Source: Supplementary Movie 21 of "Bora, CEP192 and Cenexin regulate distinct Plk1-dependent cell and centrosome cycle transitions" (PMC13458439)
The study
The authors deplete three Plk1 co-activators (Bora, Cep192 and Cenexin), singly or together, in human hTERT-RPE1 cells and test what each one does in the cell cycle and the centrosome cycle.

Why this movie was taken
It belongs to a live-imaging set measuring how long cell-cycle phases last; this one covers G2. The description supplied is cut off; from its place in the series the treatment is most likely Cenexin siRNA. Cells carry endogenously tagged mRuby-PCNA (most likely red): nuclear spots mark active replication forks, an even nuclear signal is seen outside S phase, and the signal leaves chromatin in mitosis. SiR-tubulin labels microtubules and SPY505-DNA labels DNA; their display colours are not stated, but are probably green and blue respectively. Single merged panel, widefield 60x, one frame every 10 min, clock in h:min from 00:00 to 04:30. Scale bar 5 µm.

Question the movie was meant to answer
Does this depletion change how long a cell spends in G2, or not?

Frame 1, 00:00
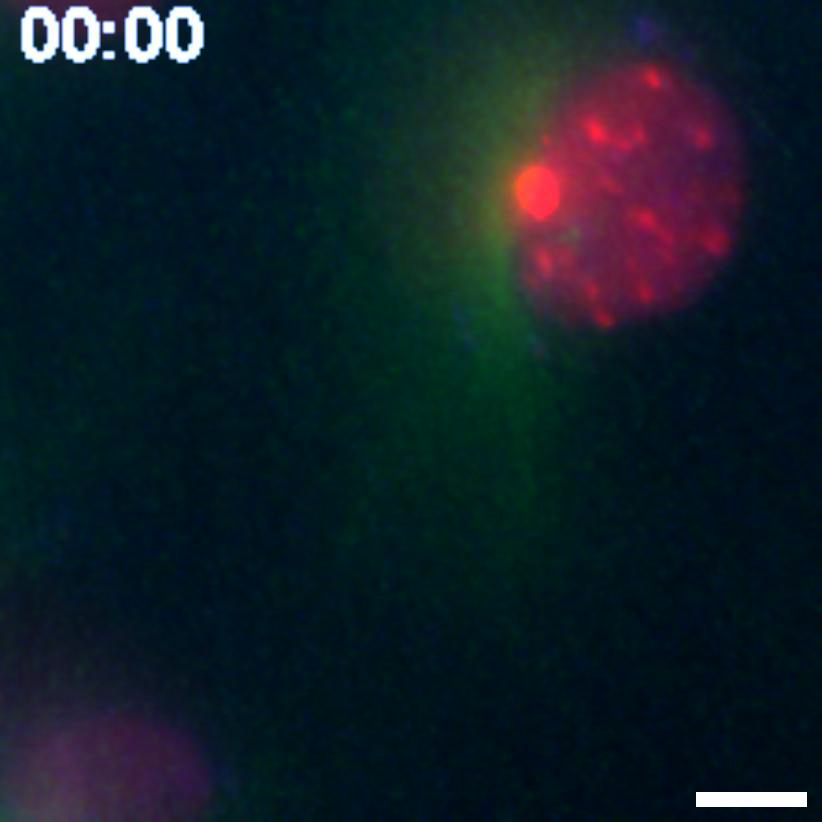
This cell is finishing DNA replication, so its G2 clock has not yet started. PCNA, the sliding clamp that holds polymerases on DNA, gathers in a limited number of coarse spots, many near the nuclear edge. That pattern is typical of late S phase, when heterochromatin is copied. One much larger, rounder PCNA-channel body sits at the nuclear margin. It could be a large late-replicating domain, perhaps the inactive X of these female-derived cells, or an aggregate outside the nucleus; its behaviour when the other foci dissolve should help tell. Microtubules are densest along that margin as a broad band, with no spindle. A separate small tubulin focus overlies the nucleus about 3 µm in from the same margin, and may be the centrosome lying above or below it. The neighbouring nucleus has even PCNA, suggesting it is outside S phase, though it is blurred.

G2 will run from loss of the last foci to mitotic entry, when the envelope breaks down and PCNA leaves chromatin. In other work, Bora helps Aurora A activate Plk1 in G2, promoting Cdk1 activation, while Cep192 recruits both kinases to centrosomes and Cenexin, a mother-centriole appendage protein, binds Plk1 there. If Cenexin is the protein depleted here, the test is whether its Plk1 pool helps time mitotic entry: a needed activator should lengthen G2, whereas a purely centrosomal role might leave it unchanged.

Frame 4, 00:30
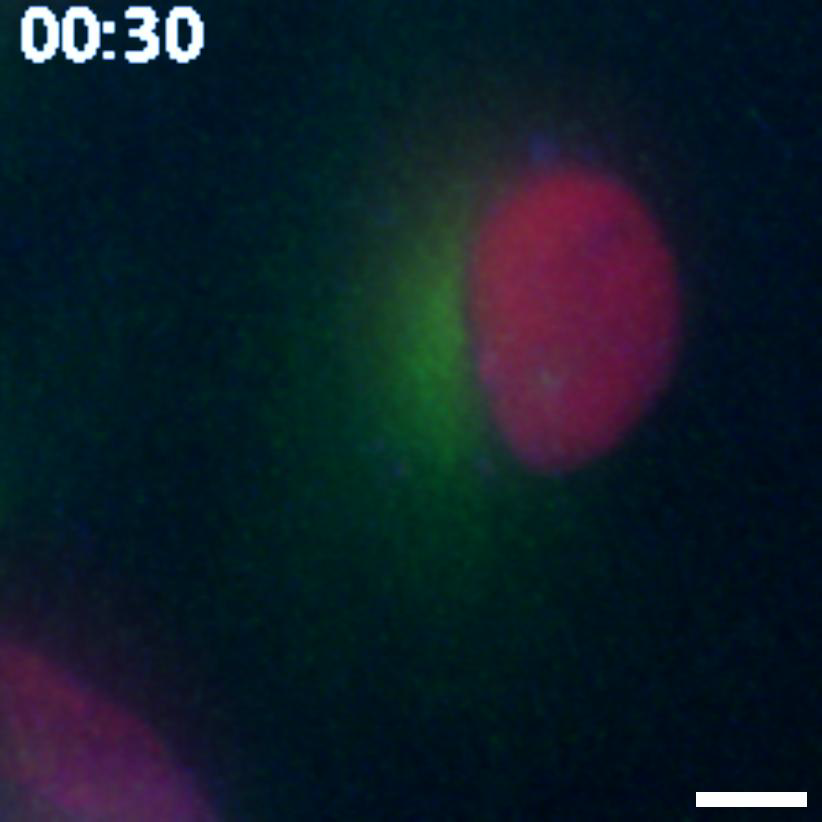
The cell completes DNA replication and enters G2 between 00:20 and 00:30. PCNA foci thin out by 00:10, only a few faint remnants at the nuclear edge persist at 00:20, and PCNA is even through the nucleus at 00:30. As the last forks finish, the clamps are probably stripped from DNA, in other work mainly by the ATAD5 unloader [PMC6546911], and rejoin the freely diffusing nuclear pool. The foci therefore vanish while the nucleus keeps most of its PCNA, its even signal falling only about 10%.

The large body shrinks and disappears along with the small foci, being among the last to go. That argues against an inert aggregate and for a late-replicating chromatin domain, with the inactive X still a guess.

In other work, ongoing replication restrains Cdk1 and Plk1, partly through Chk1 [PMC6039720], so finishing it lets their activity climb, and this is where a missing co-activator could begin to matter. Microtubules stay concentrated beside one nuclear flank as the nucleus shifts and elongates, still an interphase array. The small tubulin focus stays over the nucleus in every frame and travels with it, which favours a lasting structure such as the centrosome.

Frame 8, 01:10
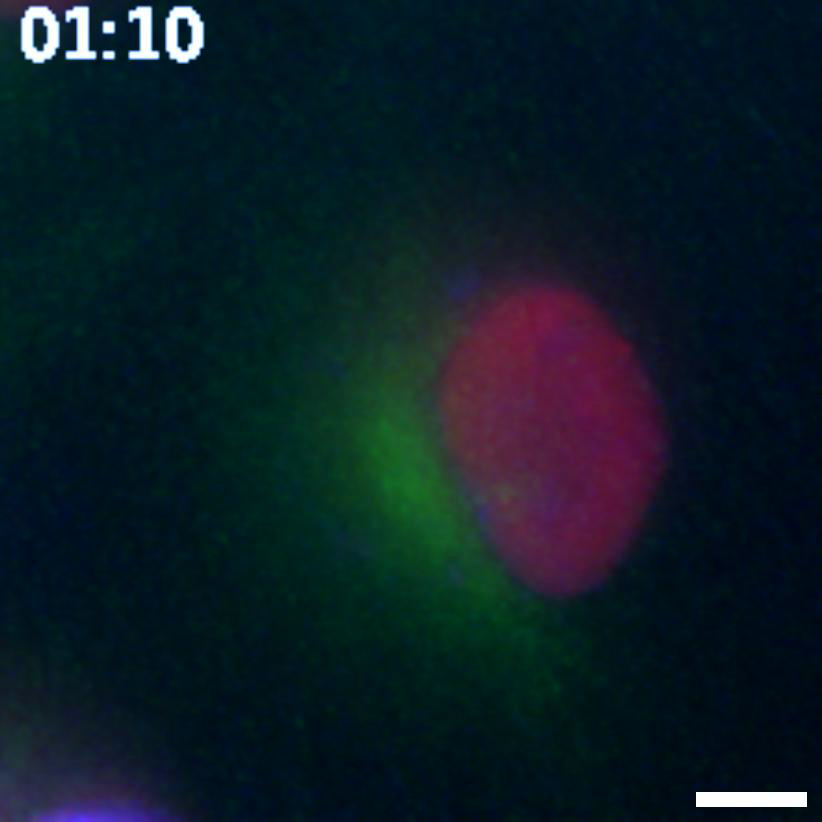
The tracked cell stays in G2, now about 40 to 50 minutes in. PCNA remains spread through an intact nucleus with no return of replication foci, so S phase really has ended. A tiny PCNA glint at the nuclear edge from 00:50 is too faint to count as renewed replication. The microtubules keep a single interphase array that travels with the nucleus and stretches along the same flank. The small tubulin focus persists over the nucleus, nearer one end, compact at 00:40 and looser with short wisps by 01:00 to 01:10; no second pole is resolved. Cyclin B-Cdk1 and Plk1 activity is probably building here without yet changing cell structure.

At the field edge, a very bright DNA body comes into view from 00:40, beside or beneath a blurred nucleus that keeps its outline, PCNA and DNA signal through 01:00. Envelope breakdown in that nucleus is therefore not shown, and the bright body may belong to another cell. A mitotic cell or a dying one with condensed chromatin would both stain this strongly, and too little is in view to choose.

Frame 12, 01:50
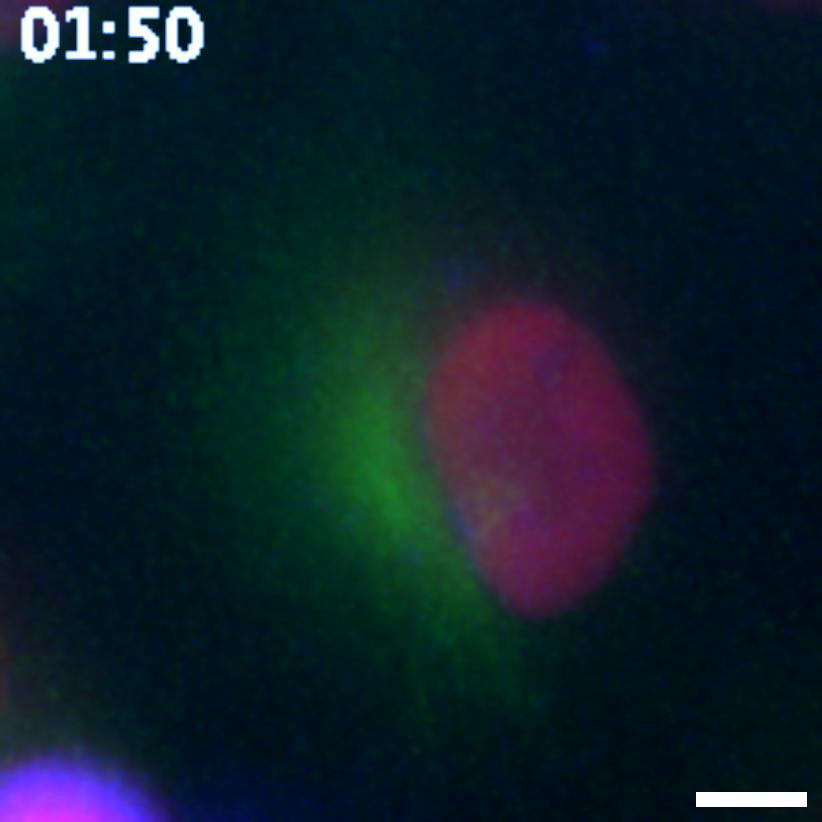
The tracked cell is still in G2, now about 80 to 90 minutes after its last replication foci vanished. PCNA stays evenly distributed inside a smooth, intact nucleus, so the cell has neither resumed visible replication nor broken down its envelope. The microtubules keep their interphase array along the same nuclear flank. The faint tubulin patch over the nucleus changes shape and brightness between frames but keeps returning to much the same nuclear site, so it is probably a real structure, most simply a centrosome drifting in and out of focus. It is a single patch, so centrosome separation is not evident. In other work on RPE cells, cyclin A2 enters the cytoplasm at the S/G2 border about 4 h before mitosis [PMC7812317], so this wait does not yet suggest a delay. Plk1 activity could be rising unseen, since none of these markers reports it.

At the field edge, the very bright DNA body moves further into view by 01:50 and is strongly PCNA-positive too. It is rounded and smooth, and its tubulin signal stays weak, with no spindle, which argues against mitosis. It could be a dying, rounded cell, though it is cut off and out of focus.

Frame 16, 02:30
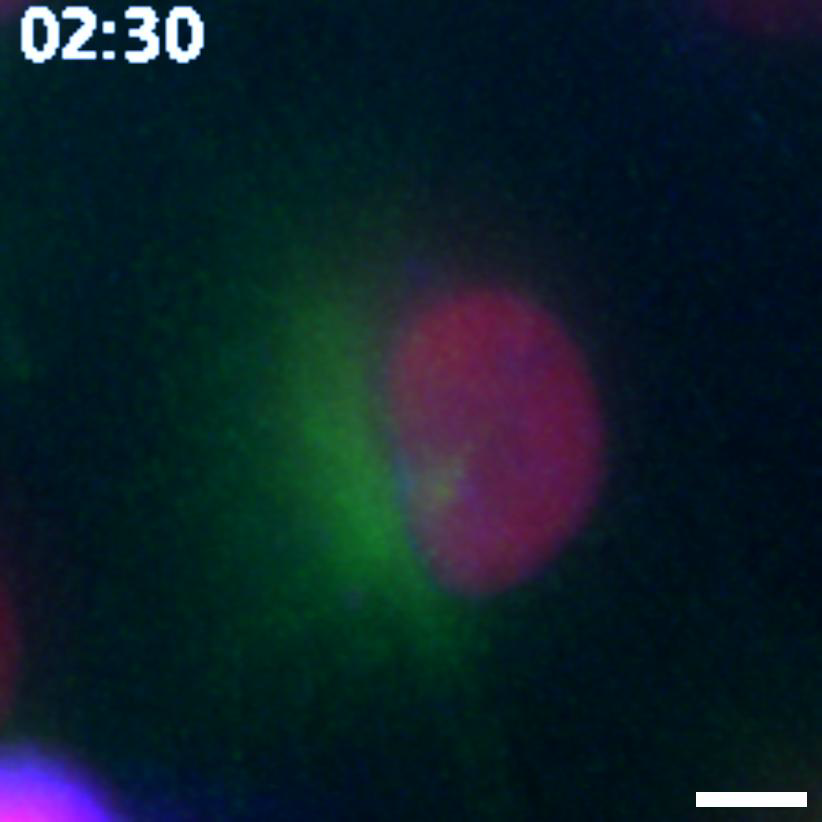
The tracked cell remains in G2, now about 2 h to 2 h 10 min after its last replication foci vanished. PCNA still fills a smooth, closed nucleus evenly, and the DNA shows no clear condensation, so Cdk1 activity has probably not yet reached the level that triggers prophase. This wait is still unremarkable for RPE1 cells and cannot separate a normal G2 from a mildly prolonged one.

Microtubules keep their dense array along the same nuclear flank. The tubulin patch overlying the nucleus stays near one site, fading at 02:00 to 02:10 and becoming clearest at 02:20 to 02:30, close to the flank array. Its persistence favours a centrosome with a few microtubules, although microtubules pressed into a nuclear groove could look similar. Centrosome separation remains unproven without two resolved poles.

The bright DNA body at the field edge stays rounded, smooth and PCNA-positive without a spindle or daughter nuclei, as a dead or dying cell would.

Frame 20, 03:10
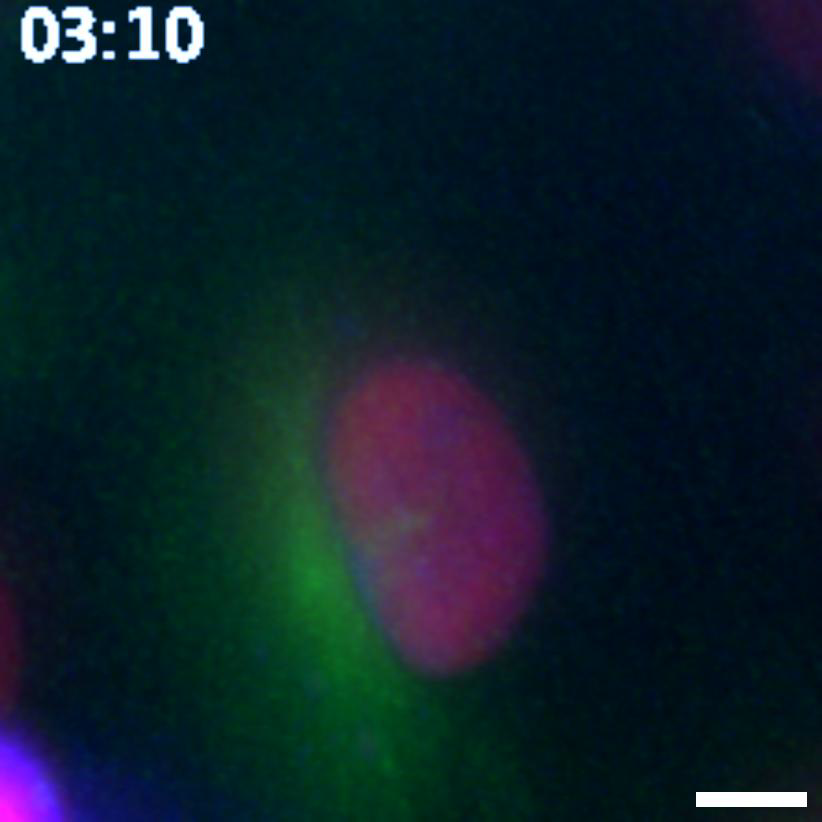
The tracked cell is still in G2, now about 2 h 40 min to 2 h 50 min after its last replication foci vanished. PCNA stays evenly distributed inside a closed, smooth nucleus and the DNA shows no clear condensation, so the envelope is intact and prophase is not evident. That is still within the usual several-hour range for RPE1 cells.

The nucleus drifts about 4 µm and its microtubules move with it, the array becoming more drawn out along the same flank. This is probably ordinary migration, with motors and nuclear envelope linkers coupling nucleus and microtubules. The tubulin patch over the nucleus shifts toward the nuclear centre, ending in a bright tip at 02:50 to 03:00 with a strand trailing back to the flank array, then dims to a short streak at 03:10. That fits a centrosome moving across the nuclear surface while still tied to the array by microtubules, and a nuclear groove is the alternative. A tubulin dot in the cytoplasm appears only at 02:40, so it is no evidence of a second pole.

The bright DNA body at the field edge is leaving view, still rounded and without a spindle or daughter nuclei.

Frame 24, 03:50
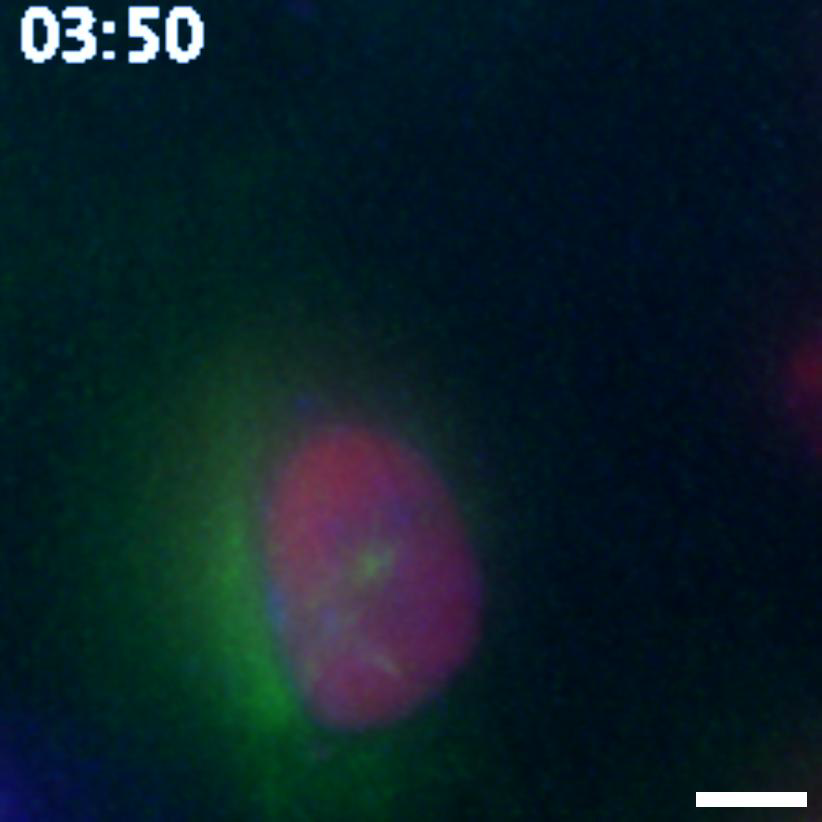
The tracked cell is still in G2, now about 3 h 20 min to 3 h 30 min after its last replication foci vanished, but its microtubules are probably starting to reorganise for mitosis. PCNA remains confined to a closed nucleus and the DNA is not clearly condensed, so envelope breakdown has not occurred.

The tubulin streak over the nucleus gathers from 03:20 into a brighter focus with short wisps, which persists through 03:50. It is best read as a centrosome above or below the nucleus nucleating more microtubules. In other work, Plk1 drives such maturation in late G2, while envelope-bound dynein pulls centrosomes onto the nucleus and can indent it. A second streak nearer one nuclear end is faint at 03:30 to 03:40 and clear at 03:50, about 4.6 µm from the first. It is probably the second centrosome beginning to separate, although a microtubule-filled fold is not excluded in these frames.

The bright DNA body at the field edge has left view.

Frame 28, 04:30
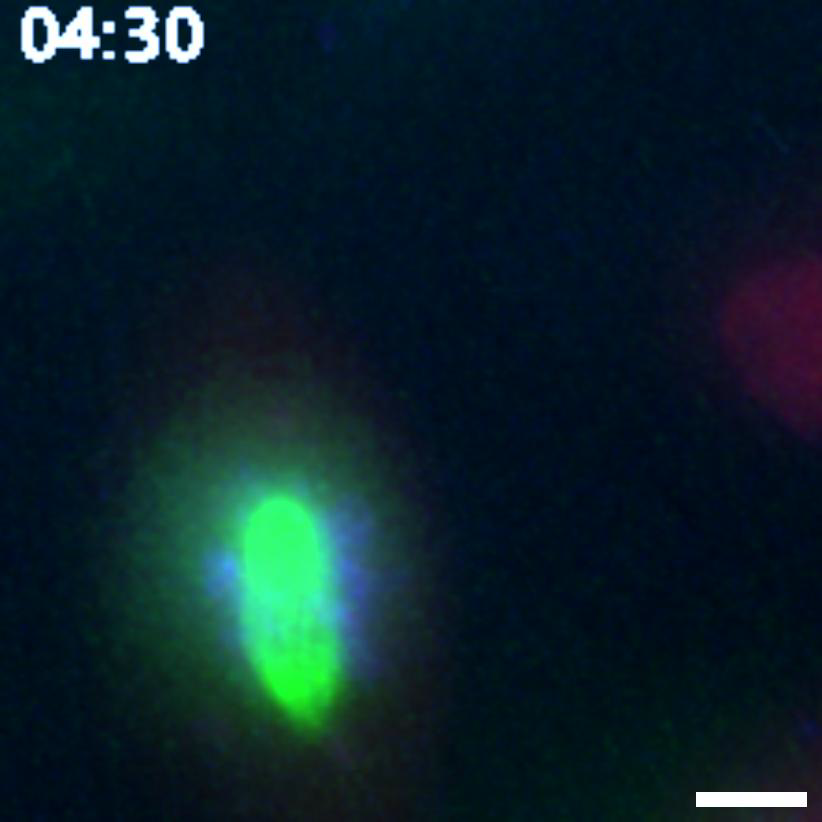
The cell ends G2 by entering mitosis between 04:20 and 04:30, about 4 h (3 h 50 min to 4 h 10 min) after its last replication foci vanished. The two tubulin foci over the nucleus now prove to be separating centrosomes. They move from about 4.6 µm apart at 03:50 to 6 µm at 04:00, 8.5 µm at 04:10 and 11 µm at 04:20, when they brighten sharply at opposite nuclear ends as the flank array fades. One sits in a deep notch of the still PCNA-filled nucleus, probably pulled in by dynein, while Eg5, the main separating motor in other work [PMC7262599], likely drives separation downstream of Plk1. At 04:20 the nucleus has shortened and its DNA is slightly brighter and coarser, so the cell is probably in prophase.

By 04:30 the envelope has broken down: PCNA has dispersed to a faint haze, and a dense bipolar spindle about 10 µm long lies within a ragged mass of chromosomes not yet aligned in a plate, suggesting prometaphase.

Centrosome maturation and separation and mitotic entry therefore all occur in this cell. Four hours is ordinary for RPE1 G2, giving no sign of a marked delay, but ruling out a modest one needs matched controls and many cells.

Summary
A cell leaves G2 when Cdk1, helped by Plk1, becomes active enough to separate the centrosomes, condense chromosomes and break down the nuclear envelope. None of these markers reports kinase activity, so the movie shows only the outcomes. At 00:00 the tracked cell is in late S phase, with PCNA clamps gathered in coarse foci. Faint remnants persist at 00:20, and by 00:30 PCNA is even through the nucleus, which marks G2 entry. For nearly four hours the nucleus stays closed and migrates together with its interphase microtubules. A small tubulin focus, probably the centrosome, overlies the nucleus from the first frame. It brightens from 03:20, and a second focus is faint at 03:30 and clear by 03:50. The two move from about 4.6 µm apart at 03:50 to 11 µm at 04:20, reaching opposite nuclear ends while PCNA is still nuclear and the DNA is only slightly coarser. Between 04:20 and 04:30 PCNA disperses and a dense bipolar spindle forms within a ragged mass of chromosomes, suggesting prometaphase.

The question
The movie, set beside its control, points to no marked change but answers only partly. The last foci at 00:20, even PCNA at 00:30, an intact nucleus at 04:20 and a spindle at 04:30 give a G2 of 3 h 50 min to 4 h 10 min. The control-siRNA G2 movie of the same paper (Movie 8) gives nearly the same: last faint foci around 00:20 to 00:30 and mitotic entry between 04:20 and 04:30. Published RPE cells also take about 4 h from the S/G2 border to mitosis [PMC7812317]. The assay can show a delay: in the next movie of the set (Movie 22, treatment not stated in the text available) the cell loses its foci by 01:10 and still has a closed nucleus at 09:30. If Cenexin was depleted here, its Plk1 pool was not strictly required in this cell for centrosome separation or mitotic entry. A modest change cannot be excluded, because this is one cell against one control cell with no readout of depletion. Bora or Cep192 could also have compensated.

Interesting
First, the large PCNA body at the nuclear edge at 00:00 vanished with the last foci. Similar large, late-lasting bodies appear in a neighbour in the control movie and in the Cenexin-siRNA S-phase movie, so it is not specific to this treatment. It is probably a big heterochromatin domain finishing late, perhaps the inactive X, which replicates rapidly and uniformly in late S phase in other cells [PMC10442229]. I am confident that it was replicating and unsure of its identity; an EdU pulse with XIST FISH or H3K27me3 staining would test both.

Second, the probable centrosome lay over the nucleus, apart from the densest microtubules along its flank, for most of the movie. The control cell also has a flank array and a faint separate tubulin focus over the nucleus (00:30 to 01:50), so the depletion need not be the cause. In other work, separated centrosomes settle at a central position underneath the flat nucleus around prophase [PMC7262599]. The flank array may be Golgi-nucleated. Confidence is moderate for the arrangement and low for its origin; centrin, γ-tubulin and Golgi labels with microtubule regrowth would test it.

Third, a very bright, rounded DNA body at the field edge from 00:40 to about 03:20 became strongly PCNA-positive but never showed a spindle, whereas the tracked cell's spindle was intensely labelled. That argues against prolonged mitosis and for a dead or dying cell, although it was cut off and blurred. Confidence is low; wider fields with a caspase reporter and cyclin B1 would decide.

